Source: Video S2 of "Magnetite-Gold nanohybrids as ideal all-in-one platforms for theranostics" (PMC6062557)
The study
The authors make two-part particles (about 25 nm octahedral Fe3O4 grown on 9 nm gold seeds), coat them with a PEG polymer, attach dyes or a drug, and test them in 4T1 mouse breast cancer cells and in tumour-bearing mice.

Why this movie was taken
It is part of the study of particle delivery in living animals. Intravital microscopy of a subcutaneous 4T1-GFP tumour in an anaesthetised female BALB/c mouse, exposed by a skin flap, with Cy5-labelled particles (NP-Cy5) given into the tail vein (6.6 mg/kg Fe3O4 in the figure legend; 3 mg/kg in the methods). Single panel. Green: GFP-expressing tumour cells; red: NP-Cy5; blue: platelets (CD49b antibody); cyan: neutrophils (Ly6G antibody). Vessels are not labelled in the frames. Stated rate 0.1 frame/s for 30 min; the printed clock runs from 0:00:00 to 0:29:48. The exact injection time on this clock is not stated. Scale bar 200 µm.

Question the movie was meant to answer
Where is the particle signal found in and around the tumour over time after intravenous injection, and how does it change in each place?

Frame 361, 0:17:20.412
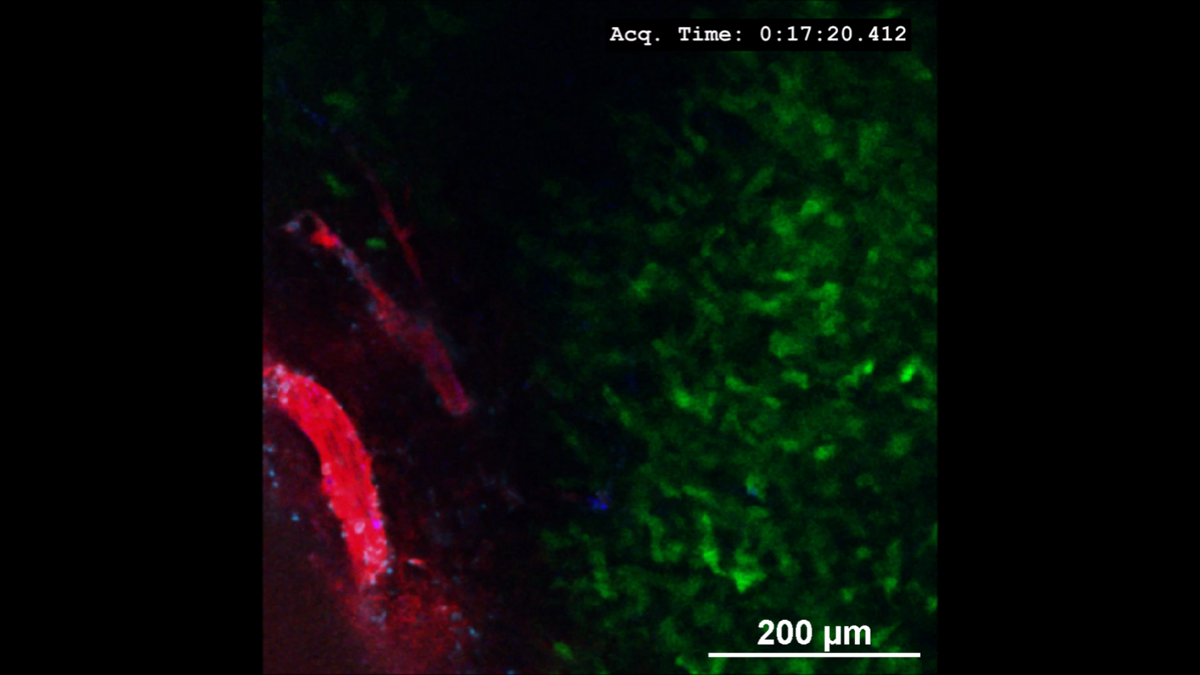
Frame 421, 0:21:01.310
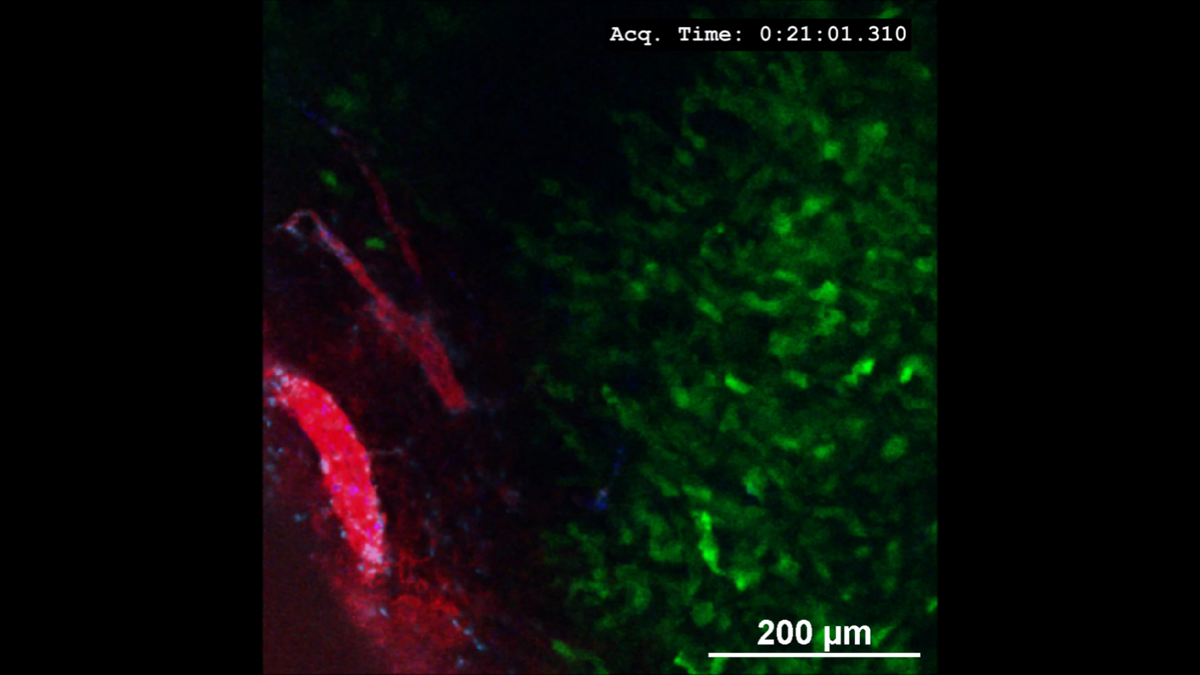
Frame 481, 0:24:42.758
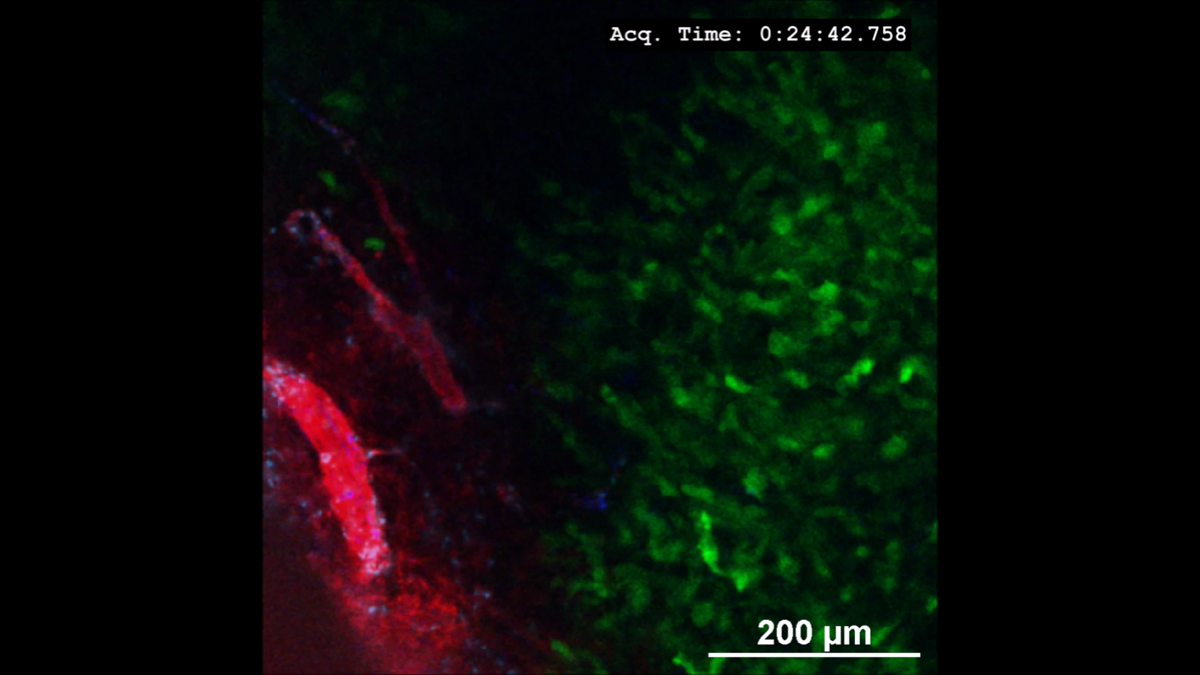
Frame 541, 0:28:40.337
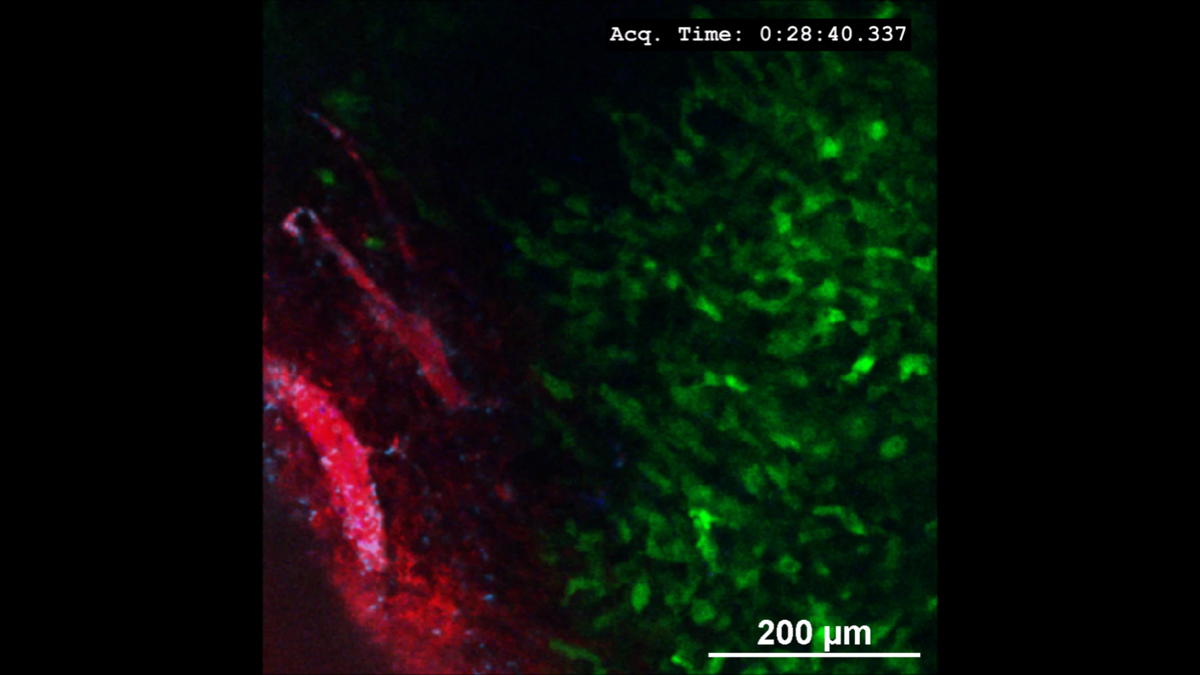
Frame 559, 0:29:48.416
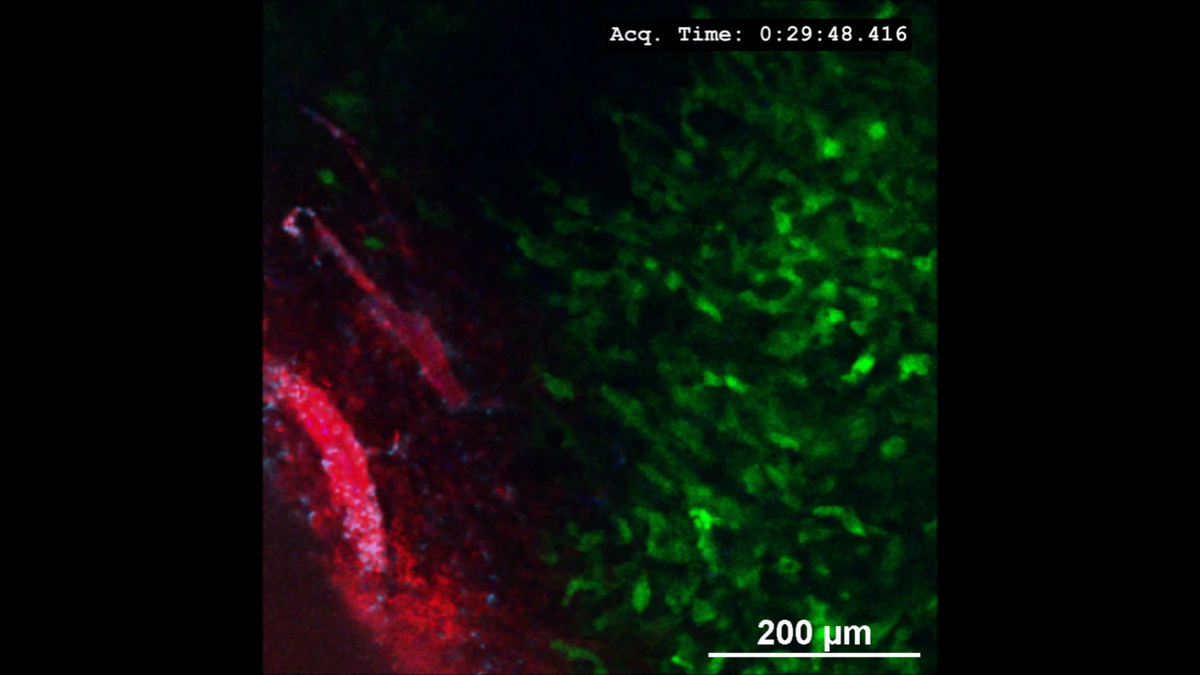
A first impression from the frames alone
A second outward-moving signal repeats the order: NP-Cy5 first, Ly6G behind. Seen: a double-labelled bulge forms at the thread root near 22:30, moves outward at about 5 µm/min and turns at the far end, with NP-Cy5 again in front. Repetition at a different exit makes a chance overlap less likely. Inference: particle carriage has a polarity, or two cell types leave in a fixed order. An early neutrophil used this thread with little NP-Cy5, which argues against plasma always being pushed ahead of a cell.

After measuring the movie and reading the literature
Particle signal leads neutrophil marker at vessel exit
In the two particle-carrying exits that could be followed in this one movie (2 of 2), a compact object leaves a tumour-side vessel with the injected particles in front and the neutrophil marker behind; this may be one crawling neutrophil with its surface label at the tail, but two cells in a row are not excluded.

What could not be tested comes first. No membrane, nuclear, endothelial or second myeloid label exists, so one cell cannot be told from two, nor uptake from surface binding. The other movies hold no comparable exit. Everything below is two events at one vessel in one mouse.

The reported event is real. From about 22 min a signal carrying nanoparticle dye and the neutrophil marker Ly6G swells at the root of a thin thread on the tumour-facing wall, then moves out. Both parts travel at 4-5 µm/min. The particle signal is ahead in 15 of 15 time points clear of the vessel edge, by 4-12 µm. At the fork the red front turns first and Ly6G follows. A lower exit on the same vessel, at about 16-20 min, shows the same order in 17 of 17 time points after emergence, though its red then fades below threshold.

The order is not an optical fault. On the same thread, minutes after injection, a neutrophil crossed with no red ahead and a faint red trail behind. A fixed colour shift could not give both orders or rotate with the cell. That early transit also argues against plasma always being pushed ahead, but weakly, since little had leaked by then. The late red is a short plug cut off from the vessel: signal behind it falls to background. The lower path already held red before its cell arrived, so a channel is not excluded there.

The simplest reading is one elongated neutrophil per event, particles in the advancing body and surface label at the tail. The parts stay joined, 16-26 µm in all, and other surface proteins are known to gather at the neutrophil rear. If so, the 'polarity of carriage' may be mainly a polarity of the label. Against it, the signals do not overlap at frames 523-532, their spacing varies, and the red total dips by 37%. A loaded monocyte with a neutrophil behind fits these points; such monocytes cross tumour vessels. I put one cell at 65% and two at 20%.

The order is not shown to be general. Among 42 moving Ly6G tracks, 29 had more red in front, 13 clearly so and 3 clearly the reverse, and only the two known cells were strong.

The source paper credits passive leakage and macrophages, and its figures of this field do not resolve the events. Neutrophil carriage of magnetic particles out of 4T1 vessels was reported in 2023. What is left as new is the front-back order in two exits, perhaps ordinary neutrophil polarity.

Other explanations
1) Two cells in tandem: a particle-loaded Ly6G-negative cell (e.g. monocyte) followed by a neutrophil. For: zero overlap at 523-532, variable separation, monocytes with MNP-Cy5 also cross. Against: continuous contact, joint length 16-26 µm, same arrangement in 2 of 2. About 20%.
2) Plasma or leaked particles ahead of a cell in a capillary or perivascular channel. For: forked, reused path; the lower path held a red thread before its cell came (frames 291-334). Against: on the upper thread the early neutrophil had no red ahead, although at 2-5 min little had leaked, so this test is weaker than it looks; the late red is a short plug cut off from the vessel. No endothelial label, so not excluded. About 11%.
3) Artefact (colour misregistration, acquisition delay). Against: order differs between early and late transit of the same thread; offset rotates with the cell; separation up to 12 µm against about 1 µm travel per acquired image. About 1%.
4) A specific mechanism that places particles at the leading edge: not separable from label pushed to the rear. About 3%.

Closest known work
Nearest: PMC10674452 (opened, passages; its Figs S7, S8 not seen). Same: 4T1 tumour, intravital, MNP-Cy5 captured by neutrophils in blood and carried out of vessels; monocytes with MNP-Cy5 cross too; liposomes instead follow behind an exiting neutrophil, like the early red trail here. Differs: particle type; the passages read state no order of particle and Ly6G. Left as new: only the front-back order, in 2 exits. PMC10431918 (opened): CD31 and CD11b at the neutrophil uropod, which stays held at the vessel during exit; no particles, Ly6G position not given. PMC8302578, PMC11196655 (opened, no match for the terms). PMC6456621, exit hotspots (search opening only). PMC13694715, uropod detachment (search opening only).

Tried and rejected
Automatic screen for red asymmetry over 341 Ly6G tracks: first version swamped by vessel glow; second, with the time median removed, recovered both visible cells but gave mixed signs elsewhere (29 of 42 forward, 3 strongly backward), partly because leaked red is textured. No general polarity is claimed. Interstitial Ly6G cells at lower right show little red of their own. The first crops missed the reported thread and showed the lower exit. Colour shift was rejected; a plasma column was judged unlikely but not excluded. Searches for Ly6G at the uropod found no direct report, in openly available titles and abstracts only.

